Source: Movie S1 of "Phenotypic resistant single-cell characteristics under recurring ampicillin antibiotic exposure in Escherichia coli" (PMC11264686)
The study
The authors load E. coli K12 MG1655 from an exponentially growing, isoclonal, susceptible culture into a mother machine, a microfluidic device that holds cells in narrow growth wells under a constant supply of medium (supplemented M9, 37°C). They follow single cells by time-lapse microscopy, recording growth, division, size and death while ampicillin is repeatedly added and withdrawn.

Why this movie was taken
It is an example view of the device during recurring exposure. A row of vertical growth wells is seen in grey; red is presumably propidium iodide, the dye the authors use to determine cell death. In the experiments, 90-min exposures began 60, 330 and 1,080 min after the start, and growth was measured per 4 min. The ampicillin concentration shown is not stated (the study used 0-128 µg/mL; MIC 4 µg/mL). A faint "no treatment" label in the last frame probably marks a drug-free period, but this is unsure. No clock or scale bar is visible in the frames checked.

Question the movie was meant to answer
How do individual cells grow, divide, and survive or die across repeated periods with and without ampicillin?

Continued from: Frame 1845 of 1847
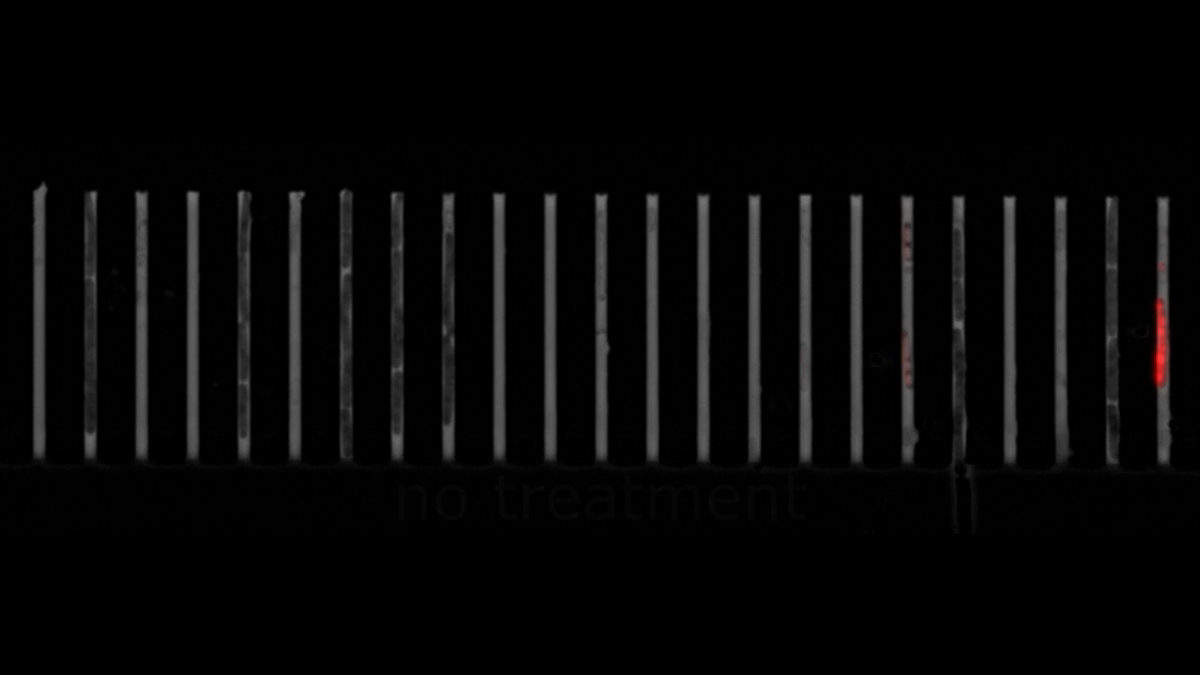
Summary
Each *E. coli* file lengthens by wall synthesis, divides and loses surplus cells to the channel. Ampicillin inhibits peptidoglycan cross-linking while, as known from other work, hydrolases and turgor still act. Times assume 4 min per acquired image (about 0.67 min per frame).

- About 0–70 min (to frame 109): sixteen of 23 wells started with cells; one lineage grew roughly fivefold, doubling in about 30 min.
- First exposure (labelled about 60–150 min): cells lengthened as septation lagged and lysed from about 40 min in (frames 153–221). Propidium iodide appeared only near frame 190, after many cells were already ghosts. Septa reappeared near withdrawal (237), but three lineages were lost.
- Second round (effects from about frame 420, label from about 440): lengthening and lysis recurred (421–493); division returned unevenly (541) and one near-arrested rod died after the label ended (589).
- About 450–1,140 min: eight lineages grew steadily.
- Third round (labelled about 1,040–1,125 min): cells stayed short and septate throughout the label (1617–1673). Lengthening and lysis came only afterwards (from about 1720); seven lineages persist at frame 1845.

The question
The movie answers it partly. In all three rounds, cells became longer while files kept doubling in roughly 30 min, so division fails before elongation, and close relatives differ in fate. Death takes at least two forms: sudden loss of dark cytoplasm, or dye filling an intact outline. Survivors resume septation and regular growth (237, 601–1537), then can be killed again. The fall from sixteen occupied wells to thirteen, eight, then seven mixes killing with washout, so it is not a death rate. The labels do not track the drug's effects consistently: they precede them in the first and third rounds and follow their onset in the second. One example at unstated concentration, without a clock or untreated control, cannot establish survival probability or separate tolerance, resistance and dose. Dye signal alone misleads both ways: unstained ghosts were dead, and some faintly stained files were growing.

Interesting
1. The dye may reveal the medium change. All corpses, and the haze in empty wells, dimmed together near frame 410 and recovered after 457; corpses dimmed together again near 1725. Both times, cells began lengthening and lysing at about the same point. I am confident of the timing; that dye-poor, drug-bearing medium arrived then is a guess. It would make the "late" third killing ordinary killing under a label running ahead of delivery. Test: add a different tracer to each medium reservoir.

2. The kind of corpse decides whether relatives survive. Pale, soft ghosts were grown through or reclaimed (229–289, 445–501, 1745–1845). Intact stained rods held the inner well, and mouth-side relatives were lost (541, 669). Washout is likely but not proven. Test: track cells in the outflow, or use wells that retain cells at both ends.

3. Near-arrest did not protect. A dark closed-end rod barely lengthened for the best part of an hour while neighbours divided, then filled with dye (505–601). It may have been already damaged rather than dormant. Test: image a membrane-potential dye and a cytoplasmic fluorescent protein in such rods.

